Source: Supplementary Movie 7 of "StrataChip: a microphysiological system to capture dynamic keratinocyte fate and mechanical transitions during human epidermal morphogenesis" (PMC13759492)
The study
The authors grow a human epidermis from immortalised keratinocytes (Ker-CT) on a collagen gel containing human dermal fibroblasts, inside a microfluidic device with an air-liquid interface, and test whether cell behaviour can be followed live in 3D.

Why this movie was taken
It follows a keratinocyte that starts in the basal layer, early in stratification (given as 2 days in culture, post-ALI); no perturbation is described. F-actin was labelled with the live probe Spy555-FastAct and imaged by spinning disk confocal, with 1 µm z-steps, one volume every 5 min for 1 h. This file is not the raw fluorescence but an Imaris surface reconstruction in a 3D gridded box; neighbouring cells are not rendered. The surface colours (pale pinkish-white and red) are assigned in the rendering to tell objects apart and are not a fluorescent reporter. A clock is printed (0 to 60 min). Scale bar 10 µm.

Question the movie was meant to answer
How do the shape, position and number of the reconstructed objects change over the hour, and where do they lie relative to the bottom of the volume?

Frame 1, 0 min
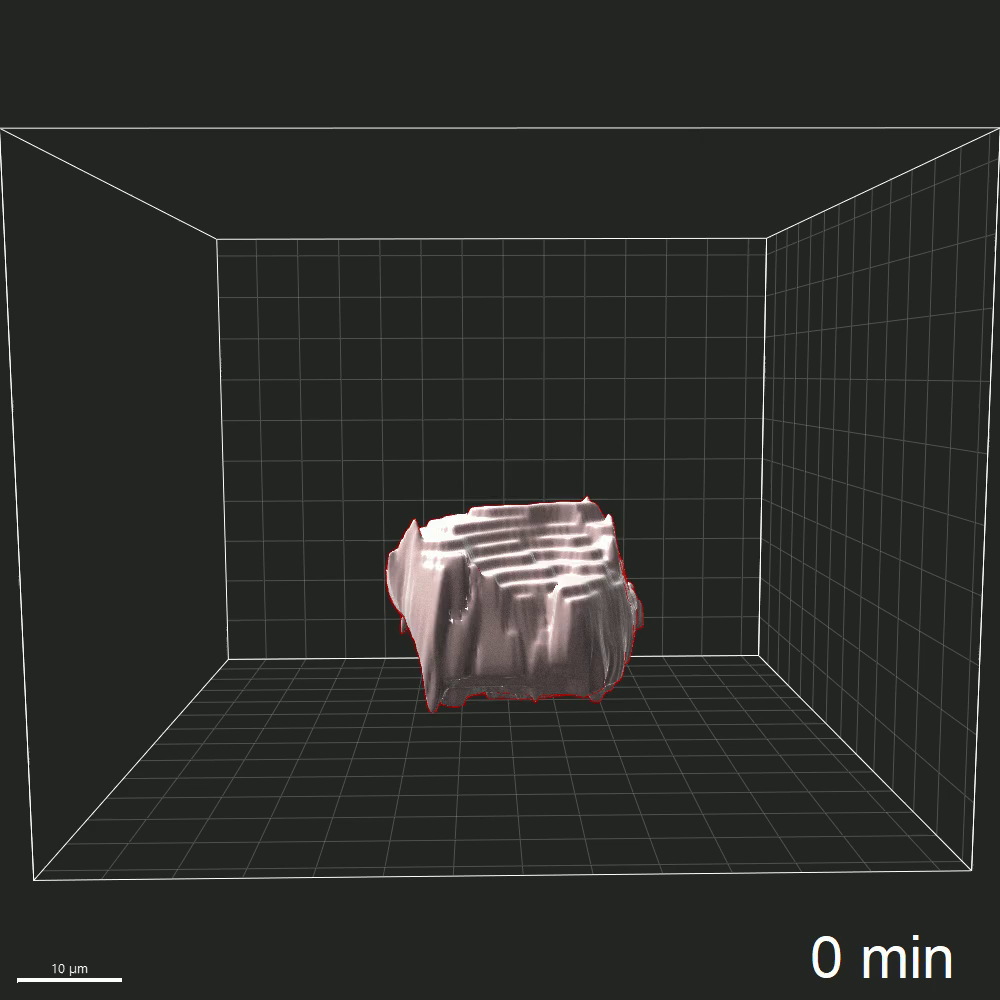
The system is a young human epidermis, in which keratinocytes of the basal layer sit on a collagen gel containing dermal fibroblasts. Basal keratinocytes generally hold the matrix through integrin-based adhesions and their neighbours through adherens junctions and desmosomes, with cortical actomyosin setting their shape. They renew the layer by dividing, and they supply the layers above either by loosening from the matrix and moving up (delamination) or by dividing so that a daughter is placed above. At this early stage of stratification, the movie can test whether one basal cell stays put, reshapes, rises or divides over an hour.

At the start, the keratinocyte is a single, undivided object, bulky and block-like, roughly 20–25 µm across and nearly as tall. Its broad, fairly flat underside lies low in the volume, consistent with a cell still seated in the basal layer, although the matrix itself is not shown. The body bulges somewhat wider than the base, and its steep, ridged flanks are probably moulded by unseen neighbours. The terraces on top mostly reflect the 1 µm z-steps, so they should not be read as membrane folds. With no nuclear or fate marker, neither cell-cycle stage nor commitment to differentiation can be judged yet.

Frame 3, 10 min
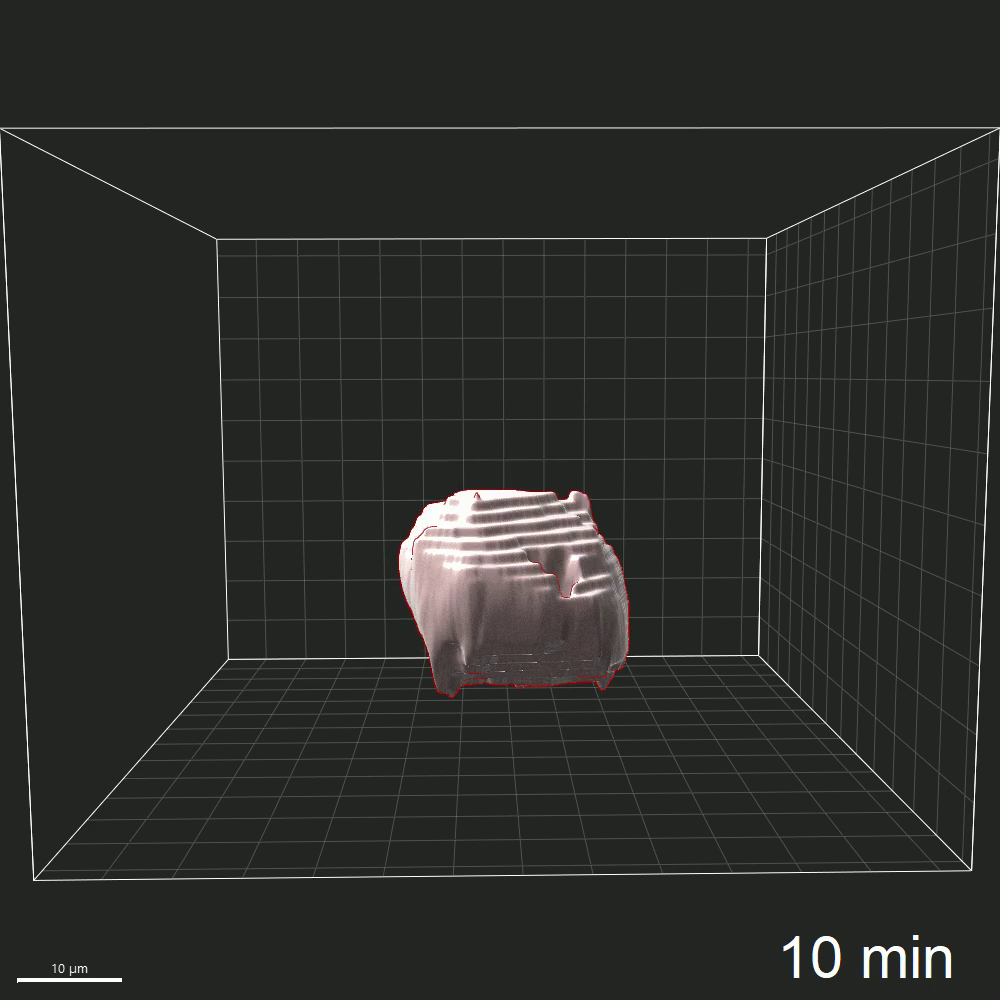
The keratinocyte stays in one piece and low in the volume, but it is becoming slightly more compact and smoother-sided. Its widest part narrows from about 24 to 22 µm, mostly in the second five minutes. The ridges and small side projections seen at the start largely disappear, leaving rounded shoulders, though a notch remains in the upper flank. A modest rise in cortical actomyosin tension could pull the surface in this way, and so could shifting pressure from unseen neighbours. Early mitotic rounding is possible too, but nothing here shows the cell has entered mitosis, and some of the smoothing may come from how each volume was segmented.

The underside remains nearly as broad as before, with two corners reaching down like feet, perhaps where contact with the matrix or neighbours persists. Top and base both sit about 1 µm higher, only around one z-step, so this is not yet evidence of delamination.

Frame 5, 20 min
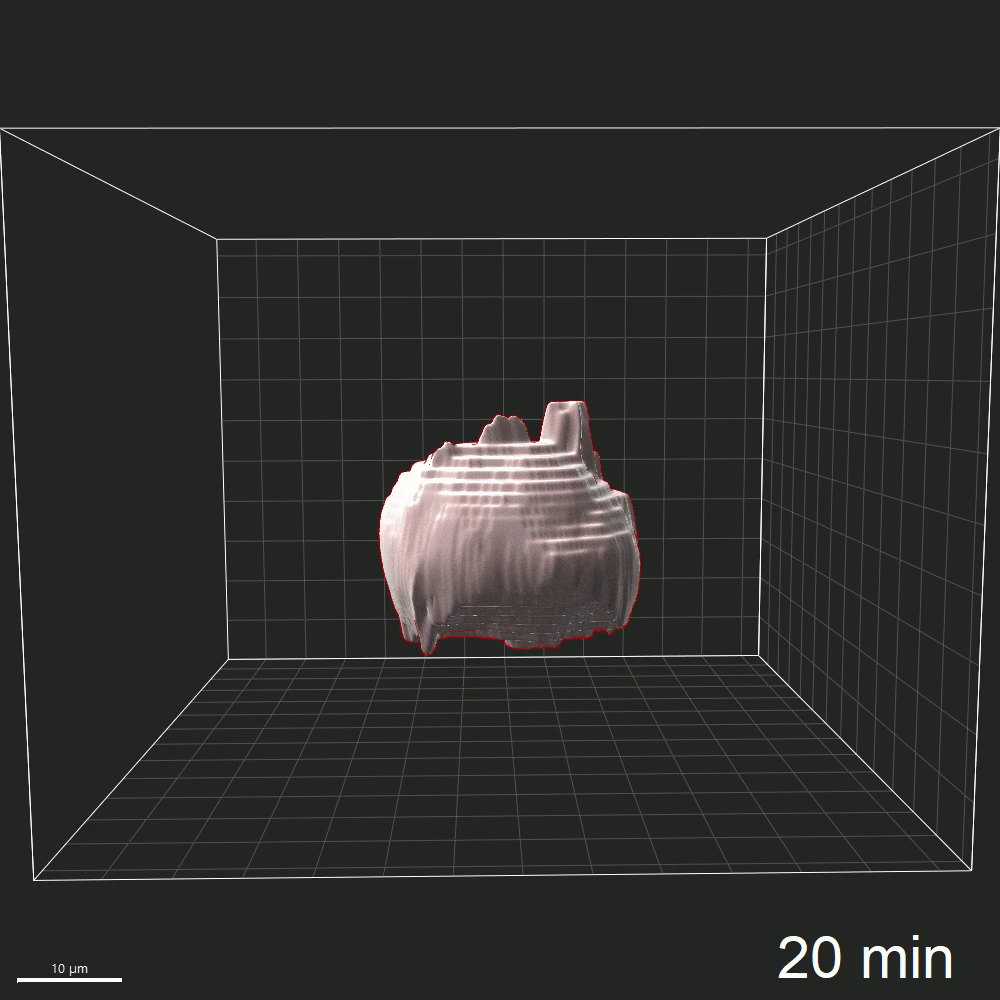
The keratinocyte is rounding up and growing taller while it stays in the basal layer. Its flanks bow outward, its maximum width goes from about 22 to 25 µm, reversing the earlier compaction, and the upper notch fills in. Early mitotic rounding is now the best reading: in other work on the epidermis, cortical actomyosin drives this rounding (PMC9205045). There is no chromosome marker to confirm it.

The underside climbs about 4 µm in the box, more in the first five minutes than the second, but this is not the cell leaving the matrix. In the raw F-actin section of the same cell (Supplementary Movie 6), the actin line along the base of the epithelium rises too, by about 3 µm beneath this cell and 1–2 µm beneath its neighbours, and the cell remains seated on it. Much of the climb is therefore drift of the tissue or stage, with some local lifting of the basal line. The broad underside, which does not taper, also argues against delamination.

Between 15 and 20 min two projections appear, reaching about 3–4 µm above the top. In that section the same space is filled by actin-rich overlying cells, above the cell's own domed cortex, so the projections are more likely captured neighbour actin than protrusions.

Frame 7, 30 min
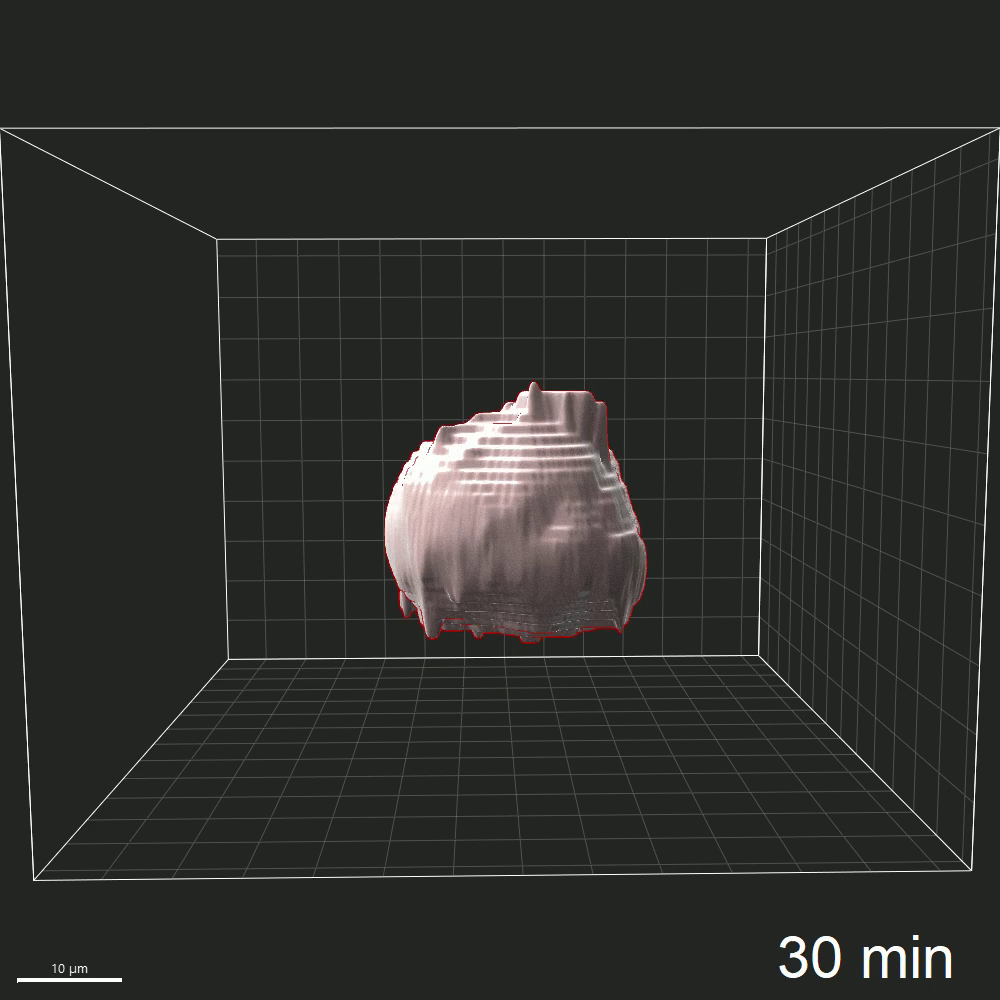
The keratinocyte holds its rounded, dome-shaped form on the basal layer, as expected of a cell preparing to divide. Its widest part stays near 25 µm, and in the raw F-actin section of the same cell it keeps a height of about 20 µm above the basal actin line, some 1 µm taller than at 20 min. The underside lifts about 1 µm in the box by 25 min and then holds. Because the whole epithelium is still drifting upward in that section, neither the lift nor the pause shows the cell letting go of the matrix or being blocked.

By 25 min the gap between the two projections has filled, leaving one broad, off-centre cap that persists at 30 min. The cell's own apical cortex forms a smooth arch several micrometres below the cap's top, with actin-rich suprabasal tissue between them. The cap is therefore probably overlying tissue merged into the object, repeated from volume to volume, rather than an apical extension of this cell.

The base stays broad with small downward points, so the cell still lacks the narrowing foot of classic delamination. It remains a single object: the shallow flank dent does not encircle it or deepen into a furrow, and there is no sign of cytokinesis.

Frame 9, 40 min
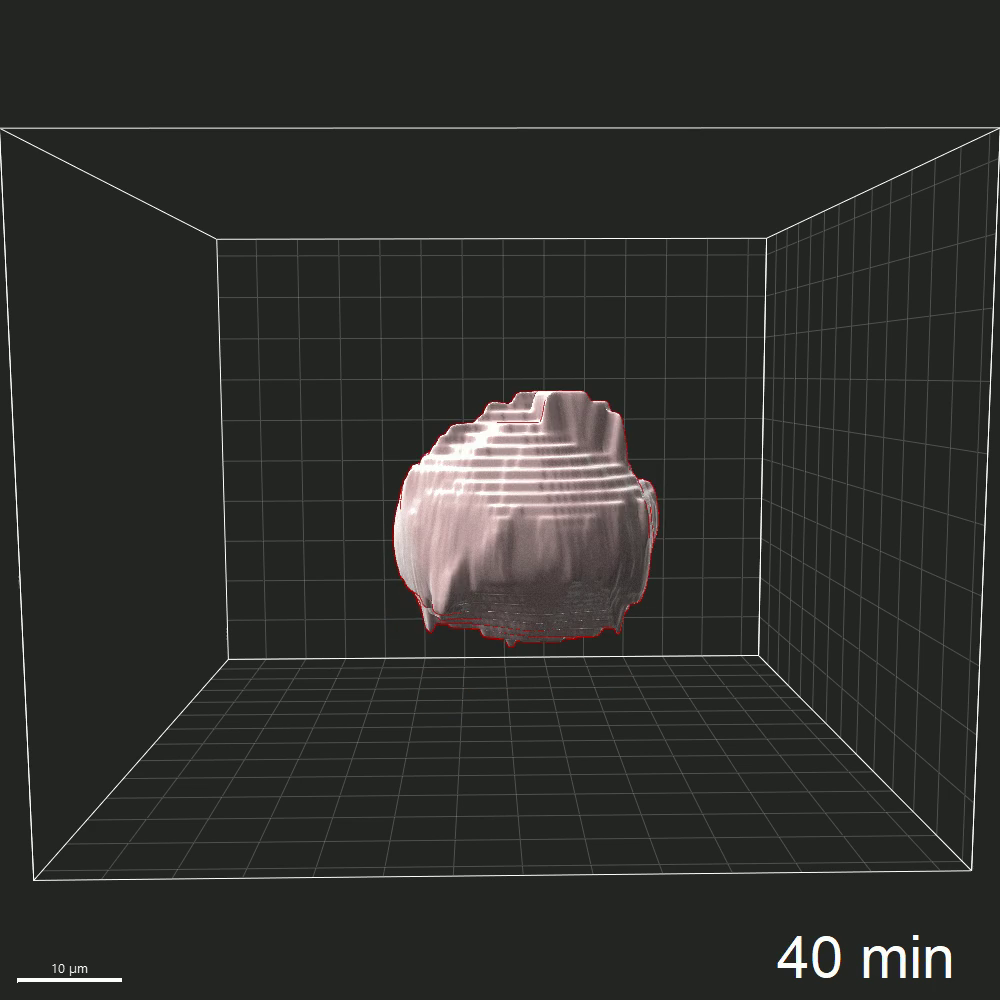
The keratinocyte is filling out above its base and becoming rounder while staying in one piece, which fits cortical tension rounding a cell in mitosis. The upper flanks broaden, most clearly by 40 min, and the flank dent has gone, so it was unlikely to be an early cleavage furrow. Maximum width stays near 25 µm, but the underside narrows slightly, from about 21 to 19 µm, as one outer foot is lost.

This small narrowing is probably the cell easing its spread edge off the matrix rather than delaminating. Adherent cells in general reduce matrix adhesion as they enter mitosis (PMC10104879), and in the raw F-actin section of the same cell the lower corners curve inward above a thick row of bright basal actin that still underlies most of it. Some of those spots could be remaining attachments, but no adhesion marker tests this.

The underside stays within about one z-step in the box while the basal actin line in that section goes on rising about 2 µm with the tissue. That line is interrupted beneath the cell's middle, so the reconstructed floor is uncertain there and the steady height is not a separate event. The cap, now wider and without its small spike, still includes overlying tissue. A small bulge on the far flank, present from 35 min, may be a protrusion or captured neighbouring actin; it is not a separate cell.

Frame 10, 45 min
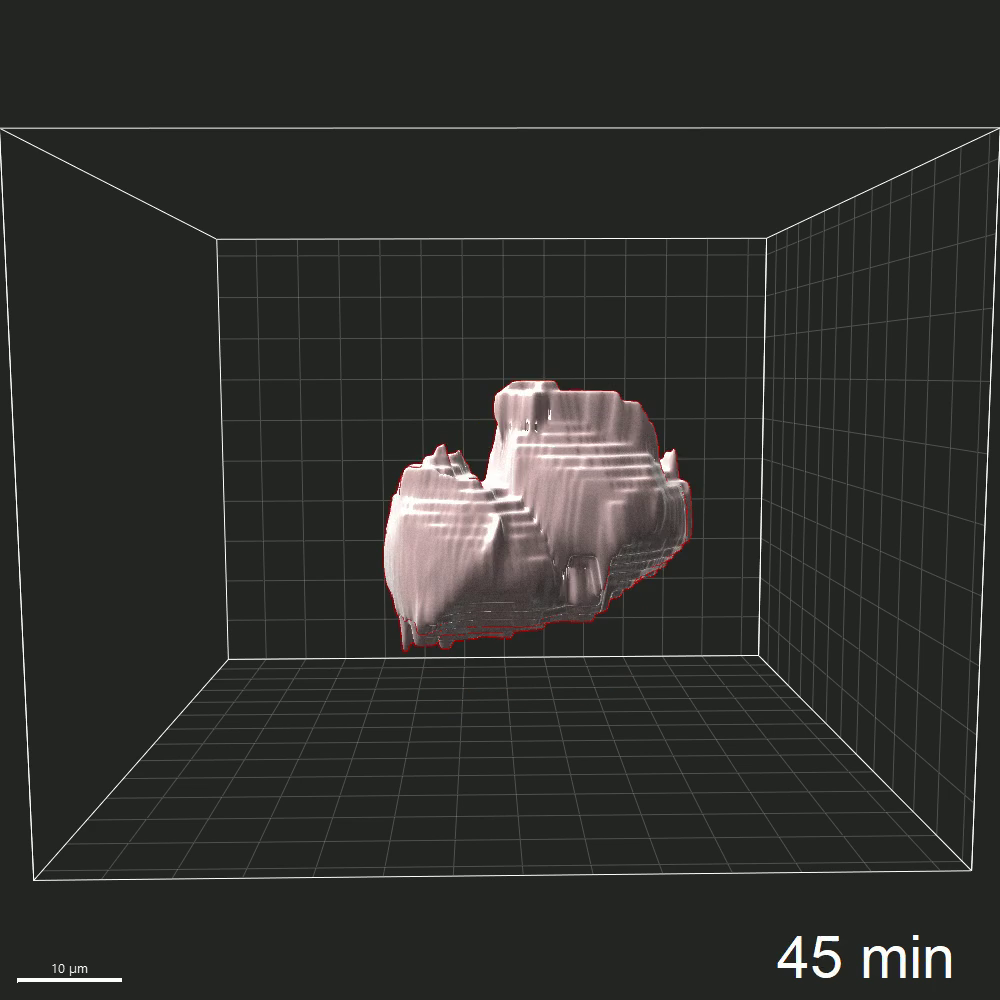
The keratinocyte is now dividing. Within five minutes its rounded body has stretched from about 26 to 30 µm and formed a deep cleft, running diagonally from the top down the near flank between two bulky lobes. Such fast elongation and pinching fits anaphase followed by cytokinesis, in which RhoA-driven actomyosin contracts around the cell's middle. The raw F-actin section of the same cell supports this: one actin-lined fold cuts in from above and another from below, with the cell body still open between them. Chromosomes are not labelled, and the lobes remain joined as one object, so separation is incomplete.

The lobes are unequal in height. One keeps the low base with its small feet, while the other's top is roughly 7–8 µm higher and its outer underside slopes up clear of the original base. In the raw section a wedge-shaped neighbour lies under that slope, between the rising lobe and the basal actin line. The division axis is therefore oblique, and could place one daughter above the basal layer; fate cannot be read from position alone.

The preceding rounding is well explained as preparation for this division.

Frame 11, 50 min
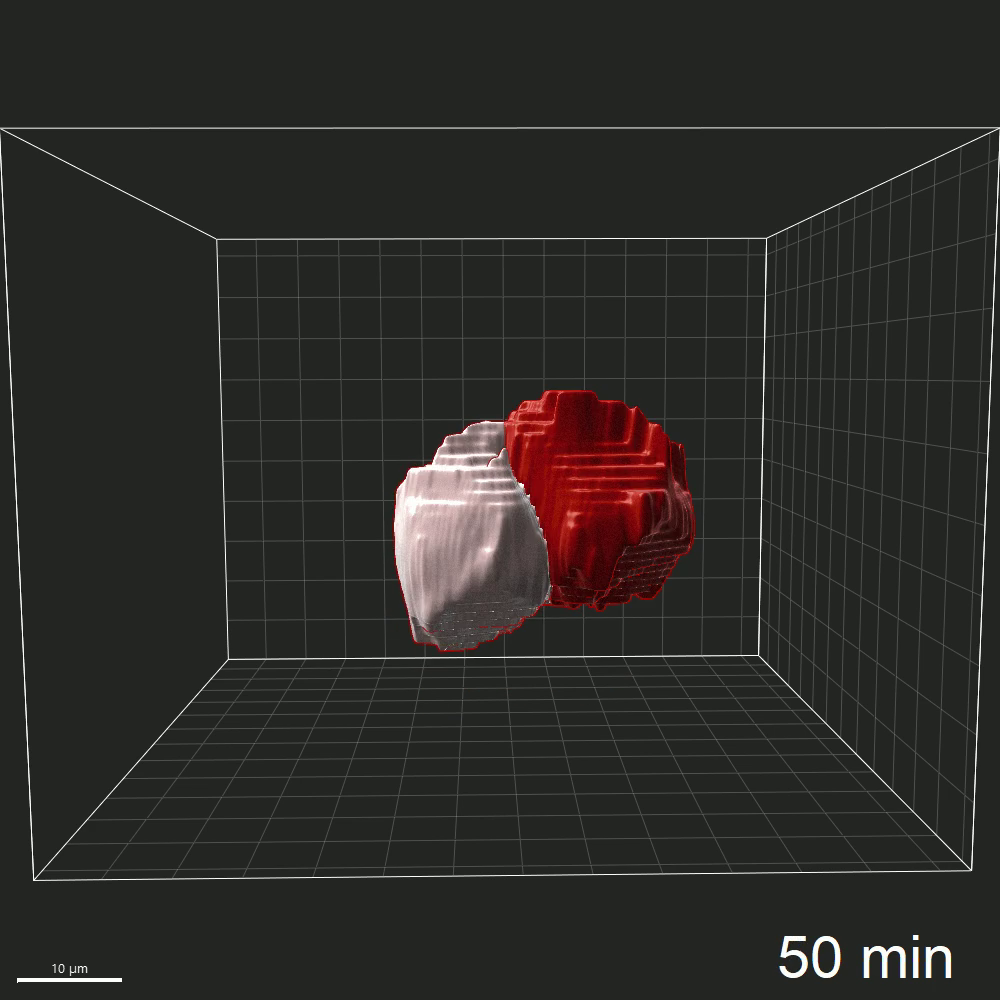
The keratinocyte has become two daughters: the lobes joined at 45 min are now separately reconstructed, meeting along the line of the cleft. Cytokinesis is well advanced, although the raw F-actin section of the same pair still shows a short gap in the actin between the upper and lower folds, so the new interface is not yet closed in that plane. Abscission, the final cutting of the intercellular bridge, usually comes later in animal cells and cannot be seen here.

The pair still spans about 29 µm, so stretching has ended, and both daughters are bulky and rounded, about 15 and 18 µm wide. They remain pressed together, as epithelial sisters often do while forming a new junction.

The lower daughter keeps the deep base, while the reconstructed underside of its sister lies about 4 µm higher. Their tops now differ by only about 3 µm, because the lower daughter's far shoulder has risen. The line joining their centres is tilted only some 20–25° from horizontal in this view, but the daughters differ in their support: in the raw section a neighbouring cell occupies the space beneath the upper daughter, whose lower border slopes up to about 8 µm above the basal actin line. The division is oblique, with the upper daughter largely off the basal surface in that plane.

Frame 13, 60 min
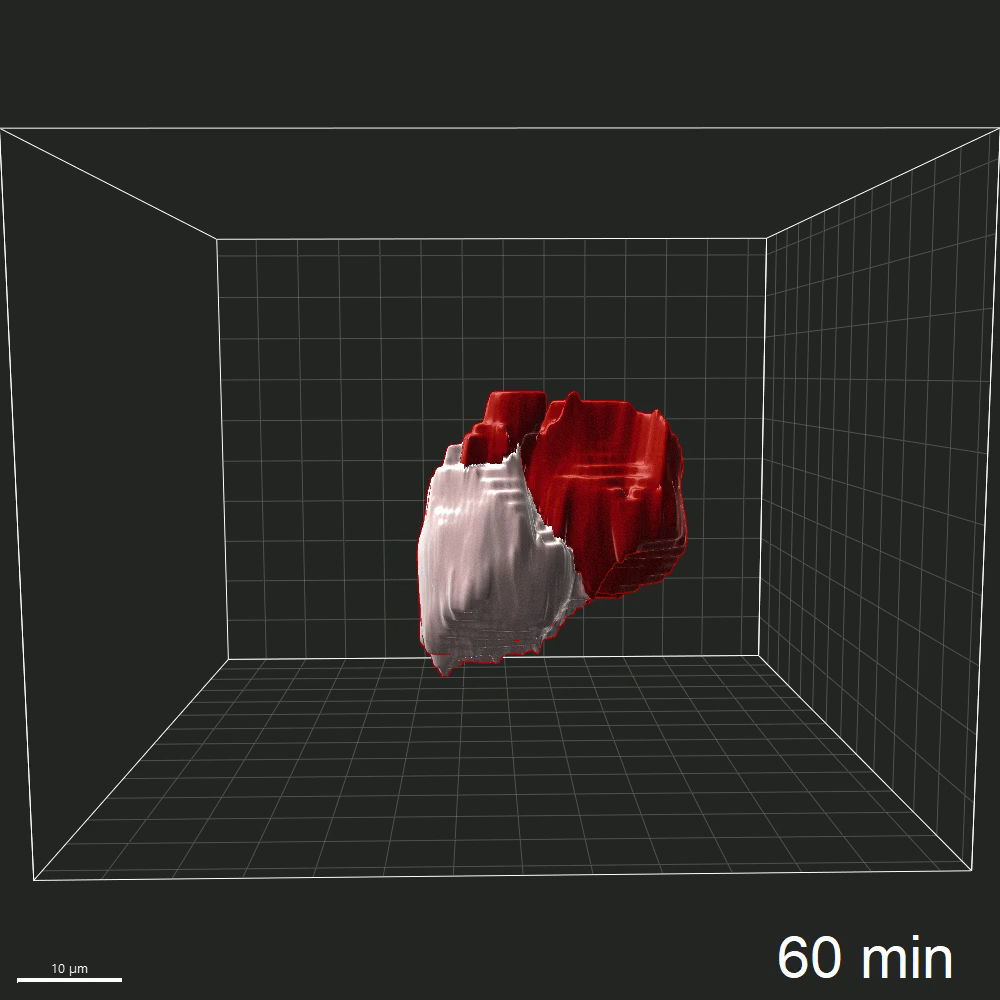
The two daughters stay pressed together and settle into a more tilted arrangement, with one basal and the other leaning over it. The pair shortens from about 29 to 26 µm, consistent with relaxation after cytokinesis. In the raw F-actin section the gap between them has closed by 55 min, leaving a continuous slanting actin line: a new sister interface.

The upper daughter is being supported from below by another cell. In that section the neighbour already wedged beneath it at 50 min spreads further along the basal actin line, and by 60 min the upper daughter's underside is nearly flat on it, about 9 µm above the line. In mouse epidermis, a daughter that loses basal contact tends to reorient toward a perpendicular division, whereas one that keeps a basal endfoot returns to planar (PMC6959978); the increasing tilt here fits the first course, although contact outside the section cannot be excluded.

The reconstruction shows the lower daughter's underside dropping about 1 µm, with a foot reaching further, and the basal gap widening from roughly 4 to 6 µm. The raw section shows no such descent: the lower daughter stays on the basal line, with bright actin feet at one corner, so respreading is not established. The piece of upper daughter seen above and behind its sister at 60 min is in one volume only and may be reassigned overlying actin. Differentiation cannot be read without a fate marker.

